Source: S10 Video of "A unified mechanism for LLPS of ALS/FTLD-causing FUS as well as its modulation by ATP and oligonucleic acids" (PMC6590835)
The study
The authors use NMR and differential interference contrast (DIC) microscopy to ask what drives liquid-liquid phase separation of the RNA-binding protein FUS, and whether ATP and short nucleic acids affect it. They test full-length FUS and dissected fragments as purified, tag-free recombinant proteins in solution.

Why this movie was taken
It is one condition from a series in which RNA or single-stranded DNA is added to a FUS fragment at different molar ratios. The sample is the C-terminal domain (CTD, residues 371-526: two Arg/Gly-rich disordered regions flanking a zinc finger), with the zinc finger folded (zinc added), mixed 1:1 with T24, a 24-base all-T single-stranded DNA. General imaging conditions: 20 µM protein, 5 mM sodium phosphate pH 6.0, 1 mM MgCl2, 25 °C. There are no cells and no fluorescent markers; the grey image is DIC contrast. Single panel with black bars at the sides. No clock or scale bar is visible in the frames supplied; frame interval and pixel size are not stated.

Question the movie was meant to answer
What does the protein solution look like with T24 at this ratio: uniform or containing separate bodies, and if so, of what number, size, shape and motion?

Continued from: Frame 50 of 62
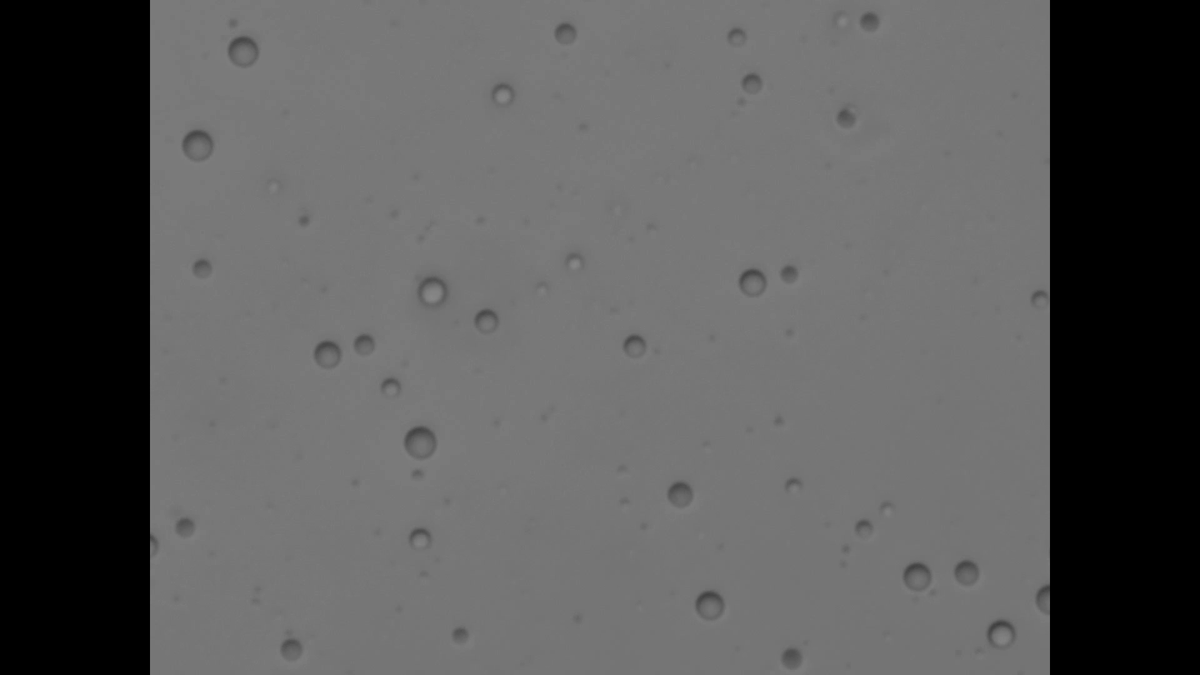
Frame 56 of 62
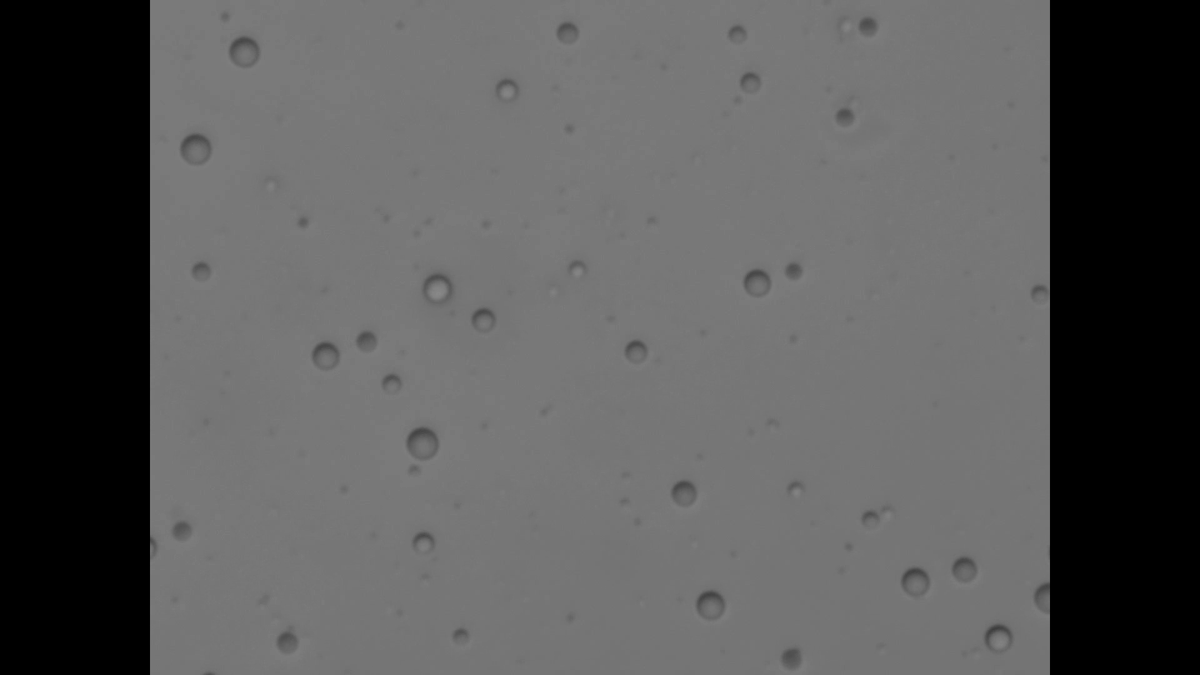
The CTD–T24 droplets remain a stable suspension moved by Brownian motion: the clearly resolved ones keep their size and round outline, with no visible fusion or dissolution. A droplet at the bottom edge, toward the left, that had drifted out of view comes partly back, so the count here depends partly on movement across the edges.

The closest encounter is between small bodies: at the lower right, a small droplet moves about two-thirds of its diameter toward a pale speck until their outlines touch, yet both remain distinct. Different depths could explain this, but the droplet is now pale-centred too, so their depths may be more alike than before, and a real contact that has not led to fusion cannot be excluded. The large pair nearby does not continue its approach, which fits random motion better than attraction. The tiny droplet below one of the largest has moved back toward its rim without joining it, so its earlier retreat was not a lasting escape.

At the upper right, the speck overlaps its neighbour again at frames 53 and 54, then shows just beyond the rim, with no enlargement to indicate absorption. Internal fluidity remains untested.

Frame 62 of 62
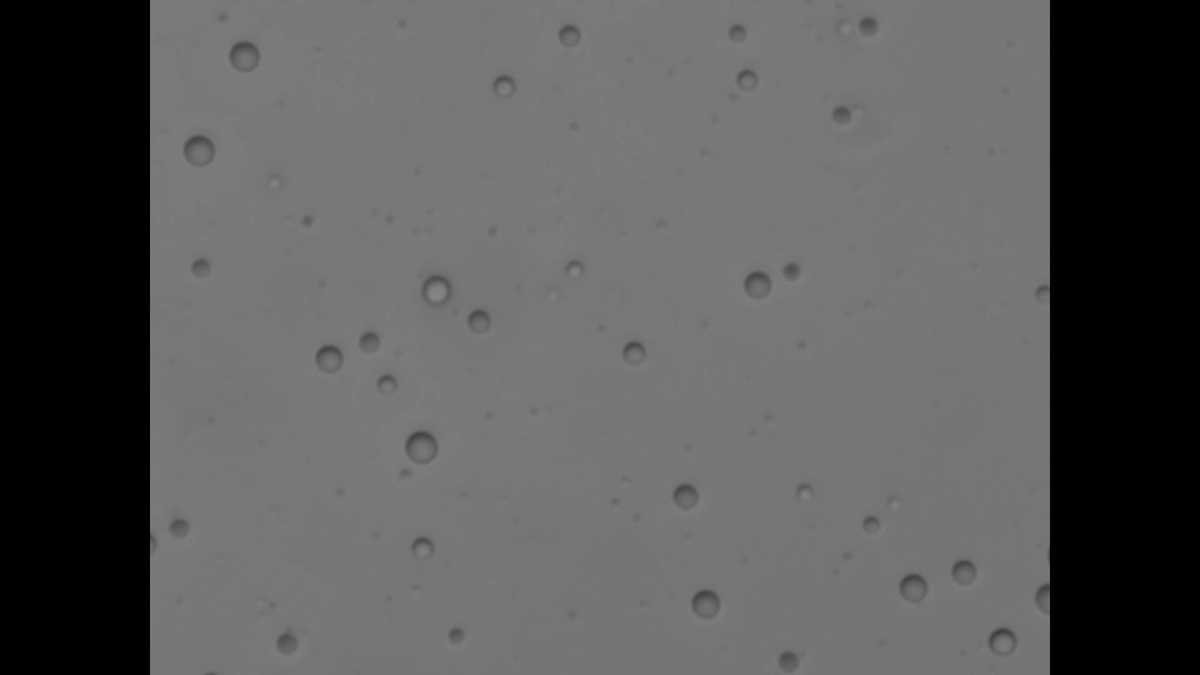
The CTD–T24 suspension ends as it began: about 35 clearly resolved round droplets plus many specks, moving without visible fusion, dissolution or growth. The closest small pair, at the lower right, stays side by side until frame 58, then separates again to nearly twice its earlier spacing as the pale speck moves away, so that encounter led to neither capture nor lasting adhesion. The tiny droplet below one of the largest slides sideways along its rim, still separate, and the larger pair at the lower right keeps its gap. Directions remain mixed, as expected for Brownian motion.

At this ratio, then, dense and dilute phases coexist, and coarsening is too slow to see over the movie. The round shapes are consistent with liquid droplets, but with no confirmed contact and relaxation, internal fluidity was never tested. Bridging of Arg-rich chains by T24 remains the likely cause: the CTD is reported not to phase separate without a partner, and T24 to induce droplets and then dissolve them as more is added [PMC11346406]. This movie alone cannot show either, or where 1:1 lies on that curve.

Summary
The FUS CTD carries many positively charged arginines on two flexible arms around a folded zinc finger. T24 carries a negative phosphate at nearly every link, so each molecule can probably bind several partners, and the resulting network condenses into a dense phase. In other work, NMR signals from 25 Arg and 4 Lys of the CTD shift when T24 is added, and the CTD alone does not phase separate [PMC11346406]; DIC shows only the separated bodies.

Separation was complete enough by frame 1 to give about 35 clear, round droplets of mixed size, plus fainter specks. From frame 1 to 62 the suspension held steady: none visibly fused, dissolved or grew. After frame 2, mean squared displacement rose in proportion to elapsed frames, up to 32 frames, and was smaller for larger droplets, as Brownian motion predicts. A small dark droplet at the upper left travelled at least twice its own diameter, while the three largest moved less than half of theirs. Some droplets also changed focus, probably by drifting in depth (the smallest of the close trio by frame 45). Leftward shifts at frames 33 and 45 did not last. Times are frame numbers because the interval is unknown; the step from frame 1 to 2 moved droplets as far as about seven later steps, so it probably lasted longer.

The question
The movie clearly answers the descriptive question: the 1:1 solution is not uniform. It contains about 35 clear droplets per field plus many specks, all round where resolved, with clear droplets differing roughly two-fold in diameter and specks smaller still. Frames 1, 15, 33, 45 and 62 all show this, with number and sizes steady apart from edge crossings and focus changes. The droplets wander independently. Absolute sizes and speeds cannot be given without scale or interval.

It only partly addresses their nature. Roundness fits liquid, but no contact and relaxation was confirmed. It cannot itself show that T24 is required or how ratio matters.

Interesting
1. Small droplets persist beside large ones throughout. Ripening may be slow because interfacial tension is low or few molecules remain dissolved; gelled droplets or a short movie could also explain it. In the companion movie of the CTD with unfolded zinc finger and T24 at 1:1, droplets flatten into surface patches, and one joins an existing patch, so that sample at least is fluid; no droplet does so here. Hour-long imaging, dilute-phase concentration measurements and FRAP would help.

2. Close neighbours overlap or touch and then separate. Two specks toward the lower left become one spot at frames 26 to 28 and part by frame 30; a speck at the upper right crosses its neighbour's outline around frame 34 and re-emerges; a lower-right pair sits side by side at frames 56 to 58, then parts. Different depths are likeliest; charge repulsion between surfaces is a weaker guess. Z-stacks, zeta potential, added salt and pushing pairs together with optical tweezers would discriminate.

3. Droplets do not visibly settle together. One large droplet left of centre stays pale-centred from frame 1 to 62, while its neighbour loses its pale centre by frame 62. For their size, four large pale-centred droplets diffused about 1.7 times faster than twelve large darker ones, so some darker ones may lie near the glass, where drag is higher. Confidence is low with so few droplets. Timed z-stacks on passivated glass would measure settling and wetting.

